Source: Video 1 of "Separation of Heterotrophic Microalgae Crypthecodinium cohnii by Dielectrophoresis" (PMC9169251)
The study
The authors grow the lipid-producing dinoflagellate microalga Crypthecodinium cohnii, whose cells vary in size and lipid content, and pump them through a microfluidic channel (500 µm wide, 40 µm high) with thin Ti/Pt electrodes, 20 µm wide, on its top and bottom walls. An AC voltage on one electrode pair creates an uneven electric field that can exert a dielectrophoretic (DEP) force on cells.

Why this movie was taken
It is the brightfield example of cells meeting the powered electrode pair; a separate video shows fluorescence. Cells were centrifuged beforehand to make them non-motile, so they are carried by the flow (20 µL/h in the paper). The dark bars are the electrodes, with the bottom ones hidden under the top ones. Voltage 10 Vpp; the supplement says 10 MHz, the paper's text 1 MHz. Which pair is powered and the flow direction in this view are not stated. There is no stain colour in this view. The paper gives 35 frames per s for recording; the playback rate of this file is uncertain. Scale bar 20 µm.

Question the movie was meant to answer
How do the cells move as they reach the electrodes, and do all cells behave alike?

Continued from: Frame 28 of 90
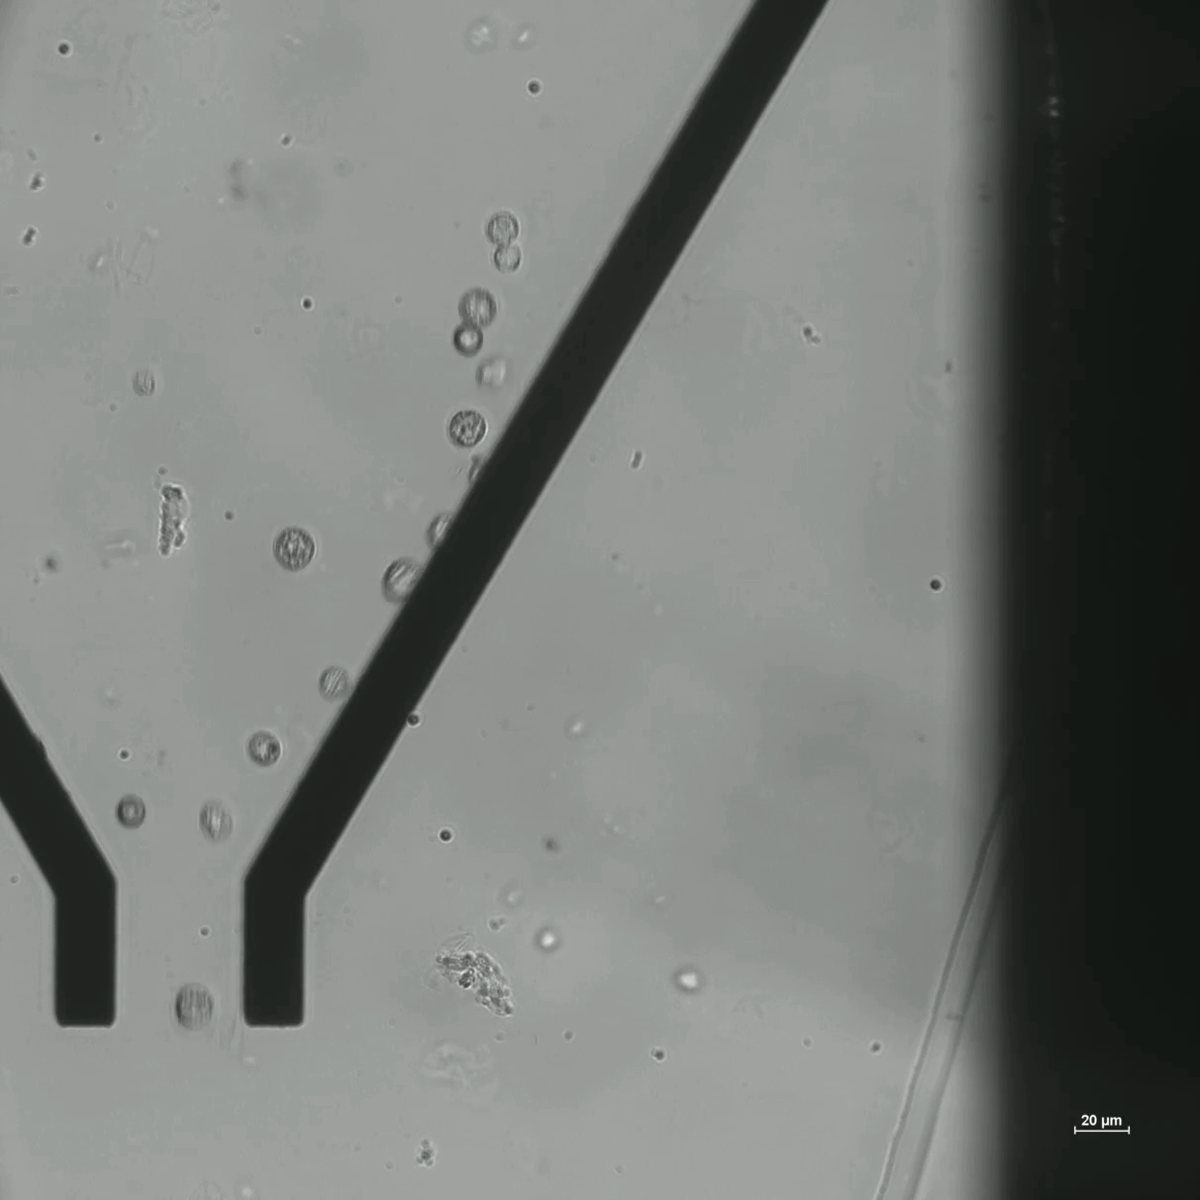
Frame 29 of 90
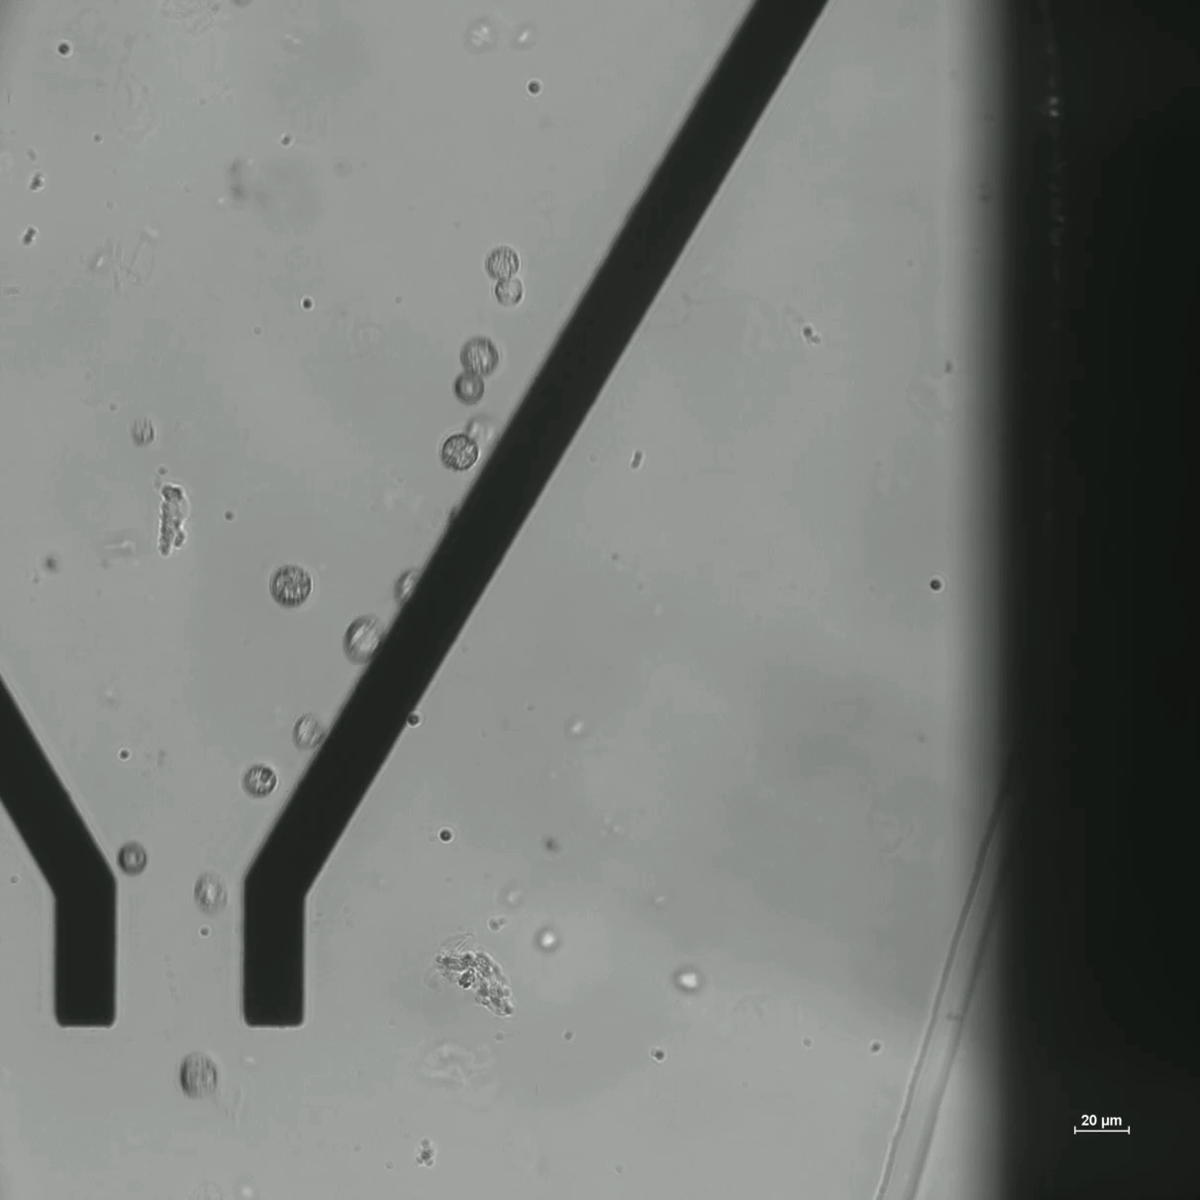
The opposite electrode still shows no sign of turning the cell that reached it. The cell is now entirely beneath the metal, with no bulge at the inner edge and nothing emerging on the far side, so crossing remains unproven. Another cell passes close inside that arm's bend, advancing about 17 µm with almost no sideways shift, which fits a weak or unpowered arm but could also reflect distance from the strong field.

The other arm keeps guiding cells, though at different depths. Large cells slide along its edge at about 23–25 µm per frame, while the cell upstream of them has shrunk to a sliver, so it is moving deeper into the barrier. The slow cell, still clear of the metal, covers only about 9 µm while gradually converging on the edge. A blurred neighbour covering about 20 µm now overlaps it; passing without visibly displacing it suggests they travel at different heights.

Both upstream groups stay paired, the faster including the refractive body, strengthening the case for attachment.

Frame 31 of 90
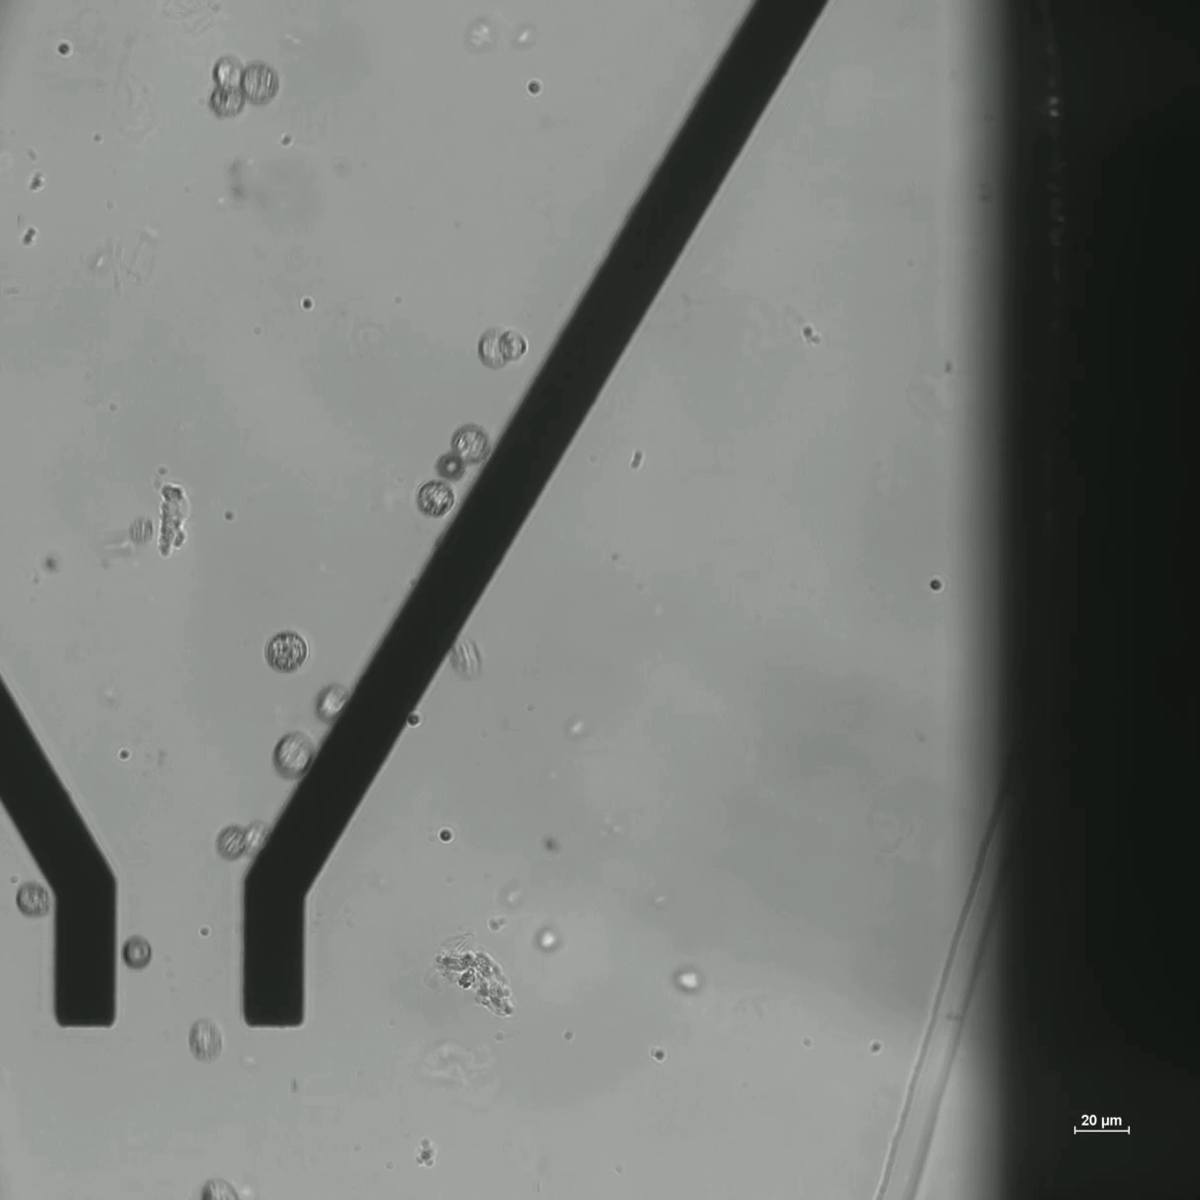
The electrode barrier is now leaking, so cells do not all behave alike. On the strongly guiding arm, the cell last seen as a sliver probably crossed: a blurred cell has emerged beyond the metal, directly downstream. Its nearly straight path of about 26 µm per frame suggests that drag overcame negative DEP. A crossing now also looks likely on the opposite arm. These crossings overturn my frame 25 inference that repulsion was sufficient for all sizes.

Similarly fast cells nearby kept sliding at about 25 µm per frame, and one shifted outward from half beneath the metal. Speed alone therefore may not decide the outcome; height, volume or polarizability could tip it. The crossing cell is not obviously small, and its lipid content is unreadable.

Both upstream pairs turned without separating, the refractive one aligning with the edge, which supports attachment while shear and DEP rotate them. A three-cell cluster has entered.

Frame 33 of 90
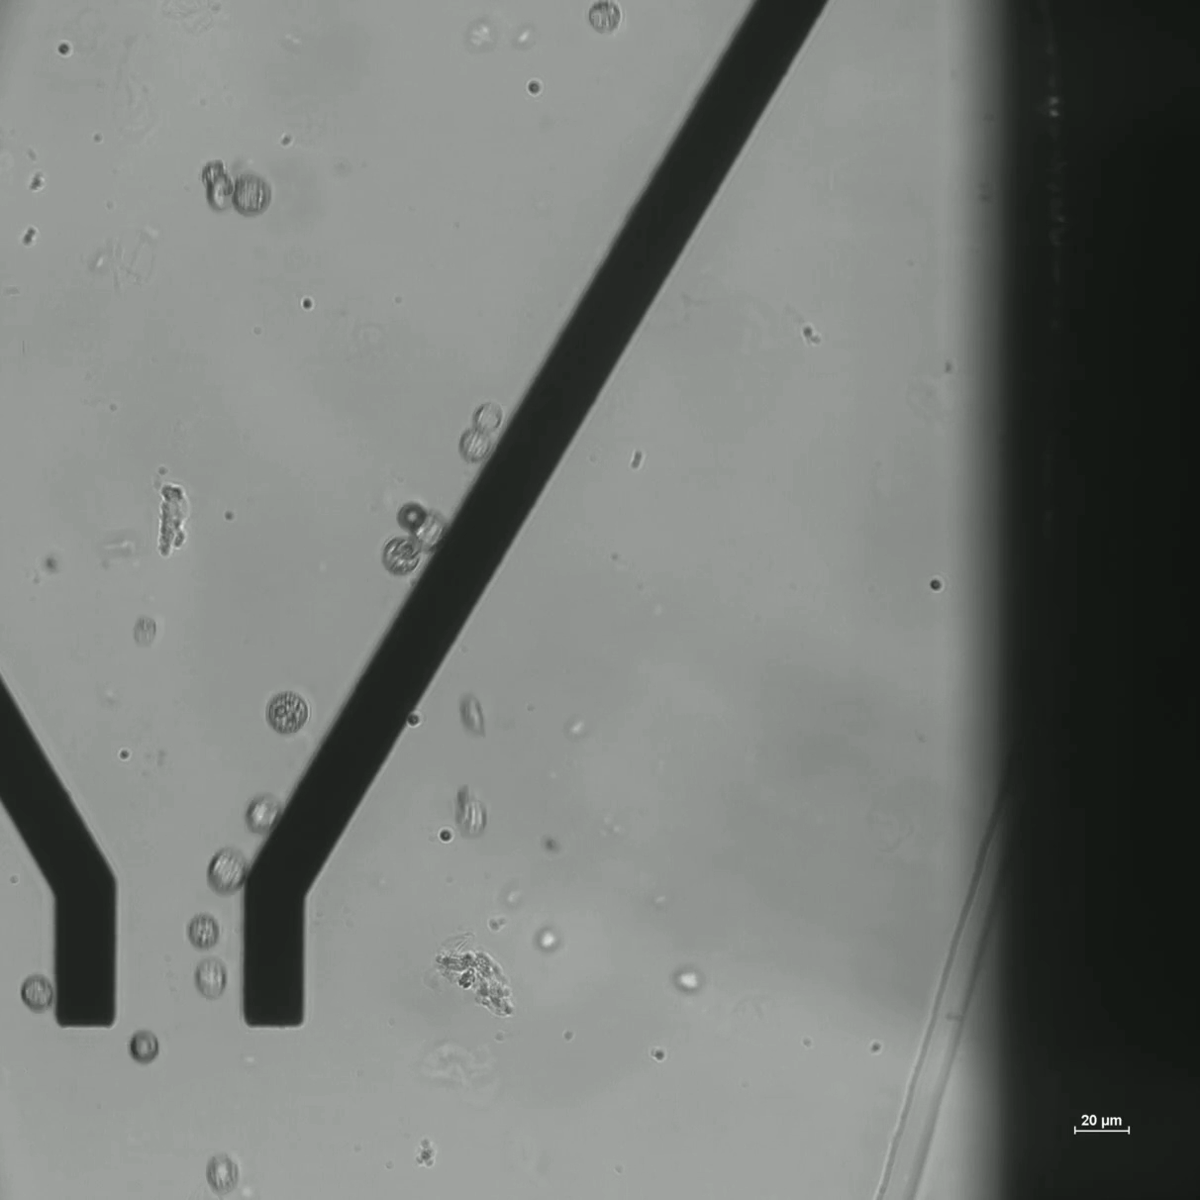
The barrier is leaking repeatedly: a second cell has now emerged from beneath the strongly guiding electrode, close behind the first and at almost the same place along the arm. Both run almost straight downstream at about 29 µm per frame, so drag carried them past their negative-DEP barrier. Two other cells still slide along that edge at about 24 µm per frame. Because the edge slopes about 30° from the flow, that is roughly the along-edge share of a similar flow speed, so speed alone does not separate crossers from guided cells. Smaller effective volume or weaker polarization contrast could; lipid content remains unreadable.

At the bend, two overlapping cells separated as the blurred one pulled ahead (about 26 versus 16 µm per frame), so they were at different heights rather than attached.

Upstream, one pair rotated into line with the edge, probably through shear and DEP. The refractive body stays in contact with its partner, which has rolled from behind it to its electrode side as the two close on a slower cell ahead. The three-cell cluster rolls together, favouring attachment.

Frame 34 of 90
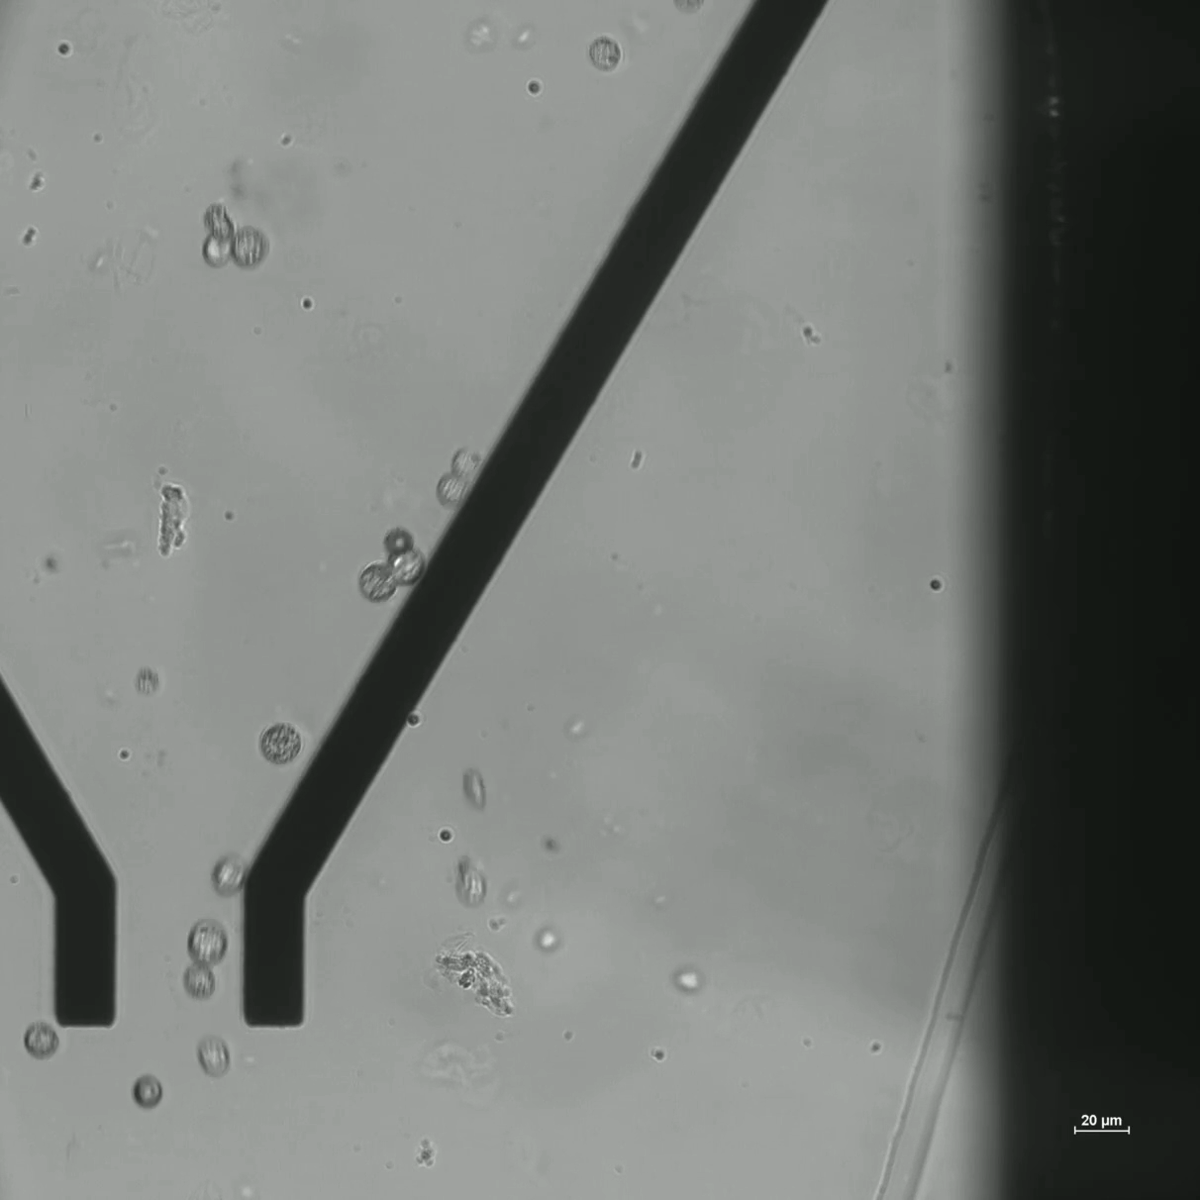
The fast guided cells pass through the funnel without crossing it. One slid along the edge at about 24 µm per frame to the bend. The cell ahead rounded the bend and, once in the gap, moved downstream at about 26 µm, matching the two crossers. This supports the idea that flow speed alone does not separate guided from crossing cells. No further crossing appeared here.

The cell that rounded the bend has caught a slower one (about 18 µm), and they now touch or overlap. The sharply focused slow cell advances only about 11 µm and is still converging gently on the edge.

Upstream, the refractive body's partner now lies between the body and the slower cell ahead, and the group has slowed to about 10–14 µm. Negative DEP opposing the flow, and drag close to a wall, could both contribute. The body and its partner are still touching after rolling through a quarter turn or more, which favours attachment; the slower cell may simply overlap them or be drawn in by attraction between polarized cells. The three-cell cluster advances together at about 19 µm while rearranging.

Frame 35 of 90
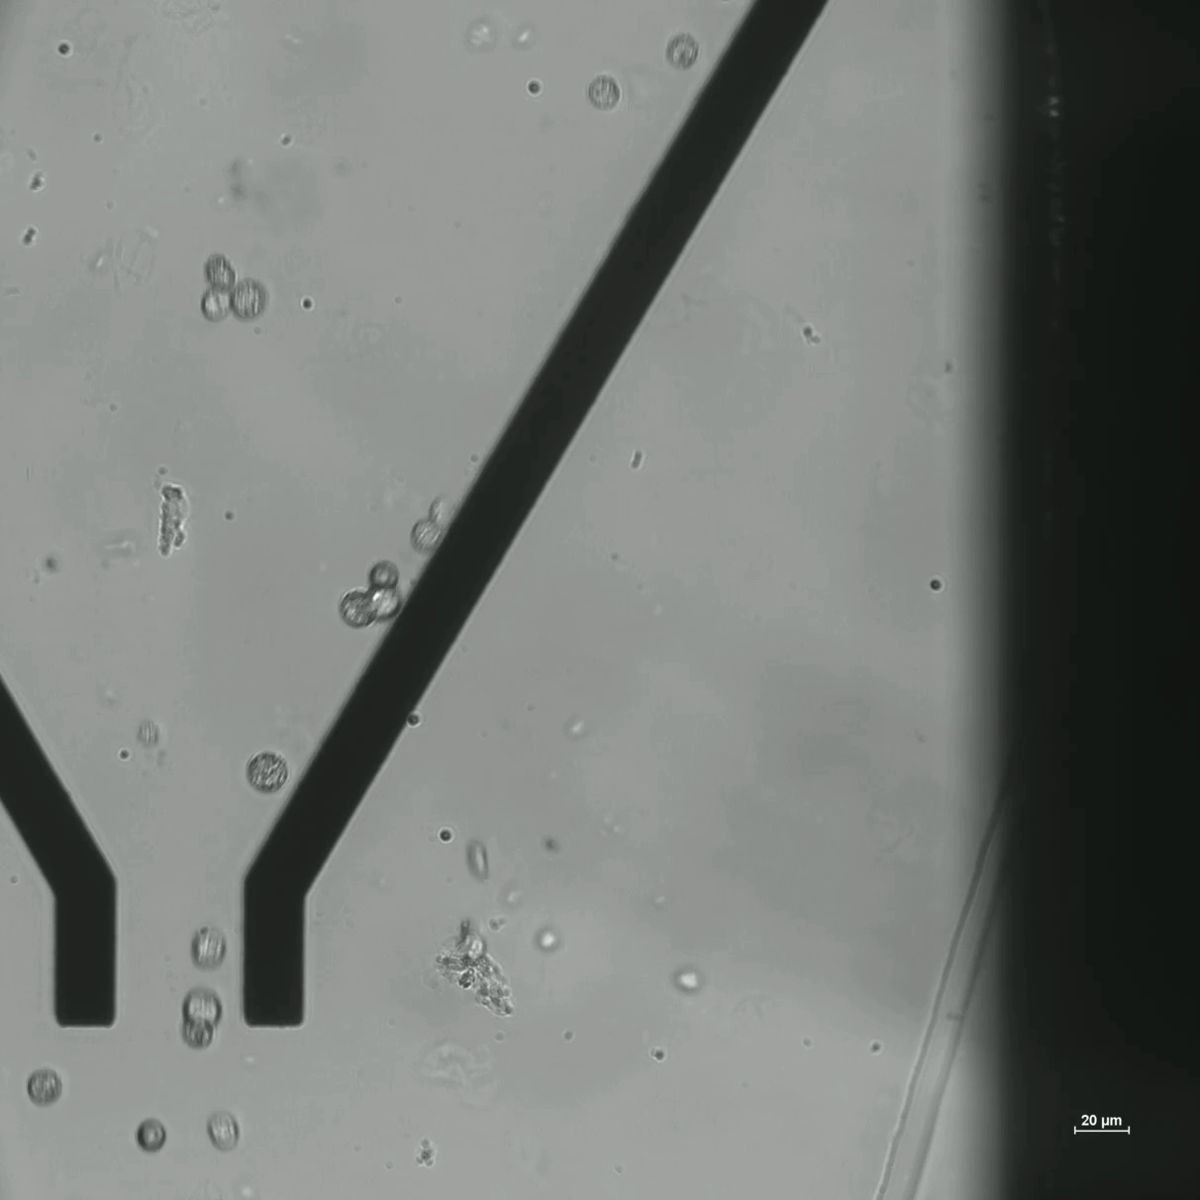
The gap is where guided cells escape the electrode's push, and the cell leaving the bend shows it: it moves about 7 µm toward mid-gap while advancing about 27 µm downstream. Ahead of it, the faster cell (about 25 versus 18 µm per frame) now largely overlaps the slower one. Their deepening overlap fits passing at different heights better than sticking.

Upstream, the refractive body's trio is still guided at only 11–16 µm per frame. Its slow leading cell turns slightly away from the edge as the body's partner presses up to it, so repulsion, contact or rotation of the group could be moving it outward. The attached pair behind, moving about 20 µm, is catching up. The three-cell cluster advances about 19 µm with its arrangement nearly unchanged, further supporting attachment.

The two crossers continue nearly straight downstream, and no new crossing appears. One now overlaps stationary debris, but contact cannot be judged. Two more cells enter upstream, the nearer to the electrode barely turning so far.

